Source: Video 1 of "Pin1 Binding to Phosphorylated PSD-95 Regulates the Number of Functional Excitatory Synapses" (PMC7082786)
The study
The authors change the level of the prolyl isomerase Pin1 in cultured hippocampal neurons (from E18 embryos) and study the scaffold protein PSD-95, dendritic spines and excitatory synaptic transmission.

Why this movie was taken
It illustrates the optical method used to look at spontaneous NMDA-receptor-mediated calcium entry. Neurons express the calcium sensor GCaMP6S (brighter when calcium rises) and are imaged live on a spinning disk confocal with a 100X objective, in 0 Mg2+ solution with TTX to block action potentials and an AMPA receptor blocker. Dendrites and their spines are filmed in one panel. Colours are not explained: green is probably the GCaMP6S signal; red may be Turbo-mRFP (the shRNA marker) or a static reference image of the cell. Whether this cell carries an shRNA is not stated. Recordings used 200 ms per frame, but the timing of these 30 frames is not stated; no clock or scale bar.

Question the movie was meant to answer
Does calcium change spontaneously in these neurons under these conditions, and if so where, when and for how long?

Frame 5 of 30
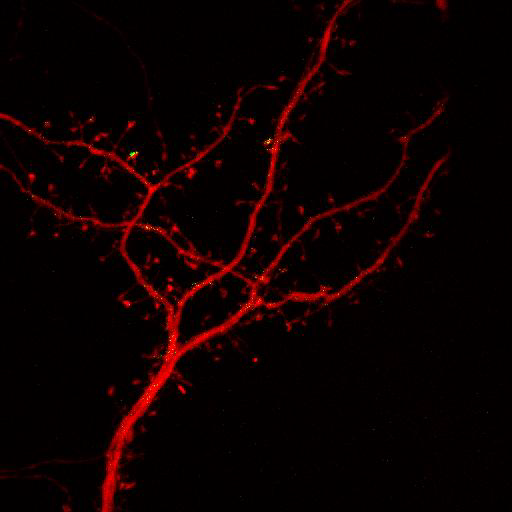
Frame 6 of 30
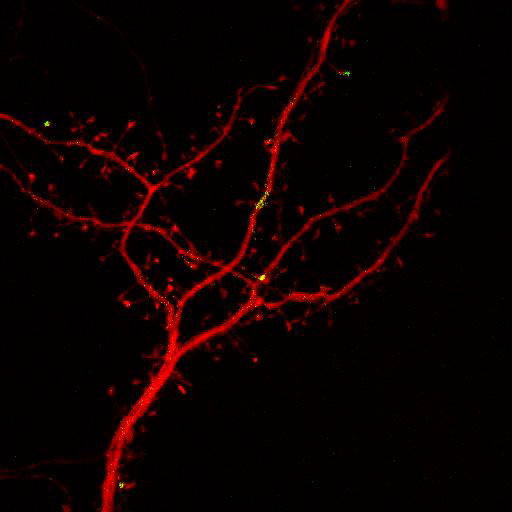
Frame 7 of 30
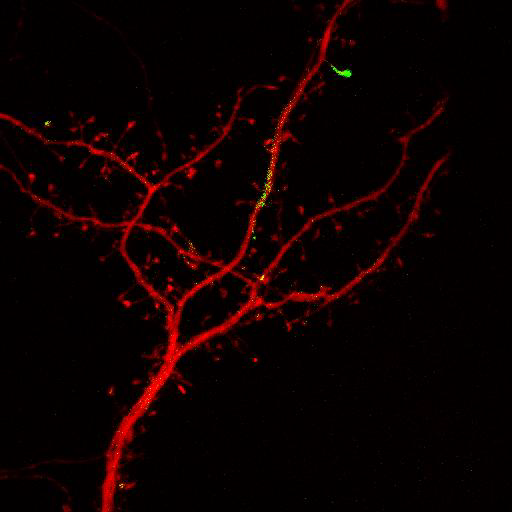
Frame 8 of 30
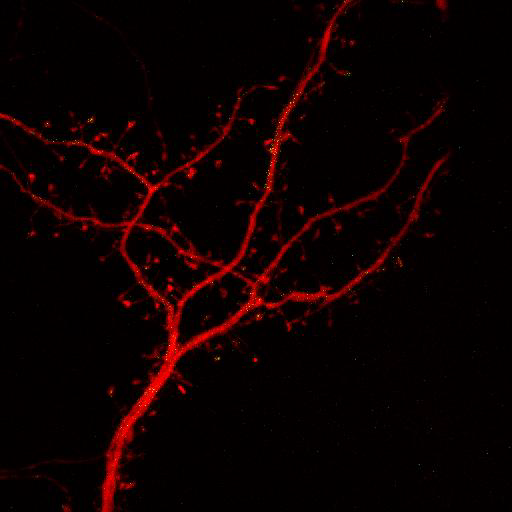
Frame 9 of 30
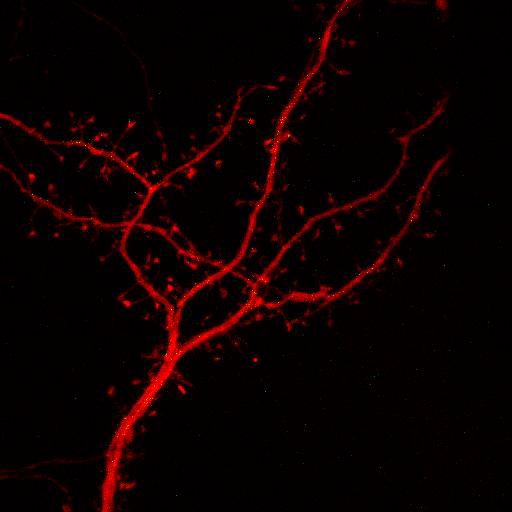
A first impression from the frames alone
Shaft calcium rises gather at dendritic junctions and often end there. Seen: most clear shaft events touch a junction: the left daughter dendrite (12-14, 25, 28), outer arm at the main fork (11, 26-28), inner arm terminal split (13) and crossing node (5, 30). Several stay in one arm and stop at the fork. The mid-ascending shaft (2-3, 6-8) is the exception. Established: local calcium release from internal stores near branch points has been described in hippocampal pyramidal dendrites, and a larger volume dilutes calcium. Inference: junctions may be hot spots for store release or shaft synapses, a different process from the spine events. The notes list these returns but do not link them to junctions.

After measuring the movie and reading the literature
Dendrite calcium flashes: link to forks unproven
Brief calcium flashes inside the dendrite shafts of this one neuron are real, and 4 of the 7 clear ones touch a fork or crossing where chance alone would give about 2, but that excess is not firm and flashes also end just as sharply where there is no fork.

Two limits come first. The cause of these flashes cannot be tested here: this is one cell, one plane, with no drug change. And the one placement test that can be run did not come out clearly for the claim.

The movie shows compact calcium flashes in spines and elongated ones inside dendrite shafts. The shaft flashes are real. The red image does not move, and the same detector run on empty background found nothing. I traced the arbor and found seven clear shaft events at about five sites.

Do they gather at junctions? Four of seven touch a fork, terminal split or crossing; random placement gives about two (p=0.115). With forks alone it is two of seven (p=0.31). Merging the three ascending-shaft flashes gives four of five (p=0.03), while leaving out the tip gives p=0.26. In favour, only one of 14 spine sites lies within 30 px of a node, so spines do not share the bias; but that radius was chosen afterwards. One 'junction' is probably just two dendrites overlapping. Two of the cited events are not plain shaft rises: f11 is a compact spot and f28 has a brighter spot beside the shaft.

Do they end there? Clearly at one of four. At the left-daughter fork the signal falls from 66 to 3 within 12 px. Yet the ascending-shaft flashes fall equally fast where there is no fork, the tip flash fills both twigs, and the crossing flash is symmetric about a point beside the crossing. Half of the in-cell green pixels are clipped to zero, which sharpens every edge.

What are they? The solution isolates NMDA-receptor events. The authors' Fig. 6E shows bright shaft stretches before APV/MK801 and almost none after, but only spines were measured; the text says no measurements on dendritic calcium release were done. Spontaneous, NMDA-dependent, store-sensitive dendritic transients are published for cultured hippocampal neurons (PMC4534843). That ordinary process, with some spread from spines (f18 is preceded by a lit spot beside the shaft), is the simplest account. No visible spine leads four other events, but one out of plane could.

What would remain new is the position of shaft events relative to forks, and this movie neither shows nor excludes it. The deciding test is distance to the nearest fork in many cells, which the authors' three-minute recordings may already allow, against random placement and against spine events, then store blockers and z-stacks. For now it is a weak lead.

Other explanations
1. Junctions are hot spots for a different, store-based or shaft-synaptic process: about 15%. For: 4 of 5 merged sites touch a node (p=0.03); spines do not share the bias (1 of 14 within 30 px; radius and list chosen afterwards); ER complexity at branch points is stated in PMC6362286. Against: event-level p=0.115, forks only 2 of 7, p=0.31; the ascending shaft 73-193 px from nodes gives 3 of 7 events; one 'node' is probably two overlapping dendrites. Needed tests, not possible here: store depletion, IP3-receptor block, APV, more cells.
2. Forks stop the signal by volume dilution: about 20% as a contributor, at 1 of 4 node events (left daughter: 66 at 24 px, 3 at 36 px; other side 10 and 8.5). Against: equally steep ends mid-shaft, the tip event crosses its split, clipping sharpens edges.
3. Spread from spines, seen or hidden: about 35%, overlapping the best explanation. For: f18 is preceded, and f28 accompanied, by a bright off-shaft spot; single plane. Against: no visible off-shaft spot exceeds the shaft before or at onset for f12, f26, f6 or f30; the tip's off-shaft signal is its other twig. Spines above or below the plane cannot be tested.
4. Imaging or compression artefact: under 2%; 0 off-dendrite detections, rises follow the shaft over frames.

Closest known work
Nearest: PMC4534843 (opened in passages): TTX-resistant, NMDA-dependent spontaneous Ca2+ transients in dendrites of cultured hippocampal neurons, reduced by ryanodine and dantrolene, described as delocalised. What is left as new here: only position relative to forks, which this movie does not establish.
PMC6541874 (opened in passages): GCaMP6f events in 0 Mg2+/TTX isolated in spines, amplitude unaffected by ryanodine plus thapsigargin. Same preparation; spine events, branch depth rather than distance to a fork.
PMC7813759 (opened in passages): dendritic calcium sparks tied to STIM1 puncta; no junction link in the passages read.
PMC6362286 (opened in passages): ER networks at worm dendrite branch points, citing the mammalian case; anatomy, not calcium events.
PMC13564900 (opened in passages): shaft constrictions forming compartments; an untested possible cause of sharp mid-shaft ends.
PMC3143187 (abstract only): larger GABA currents at trunk branch points.
The first reader's 'store release near branch points' in hippocampal dendrites was not found in 10 searches; it remains a lead from memory.

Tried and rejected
All placement tests, for and against. Event level, all nodes: 4 of 7, p=0.061, 0.115, 0.191 at contact tolerance 0, 6, 12 px; forks plus split 0.073, 0.132, 0.190. Forks only 2 of 7, p=0.31. Median distance: p=0.115 for all nodes, 0.67 forks plus split, 0.64 forks only; straight-line median 28 px against 53, p=0.12. Merged: 0.03 and 0.048; dropping f18 0.08; dropping tip 0.26. The 11-event list gave 0.035-0.044 for all nodes; for forks plus split 0.073 (contact) and 0.009 (median), and forks only 0.17 and 0.56, but counts sites repeatedly. Site sweep 0.001-0.05. Positive control: 7 of 7 touching would give p<=0.0005. Paths, nodes, merging and radii were chosen after seeing the movie; no multiple-test correction.

A general fork stop was rejected by mid-shaft ends. Drift, repeated frames and off-dendrite noise rejected. Spine lead test: negative for f12, f26, f6, f30; positive for f18; before the weak f25 rise an off-shaft spot of 28 at (146,267) lit in f23. The last two literature searches found nothing on branch-point release.

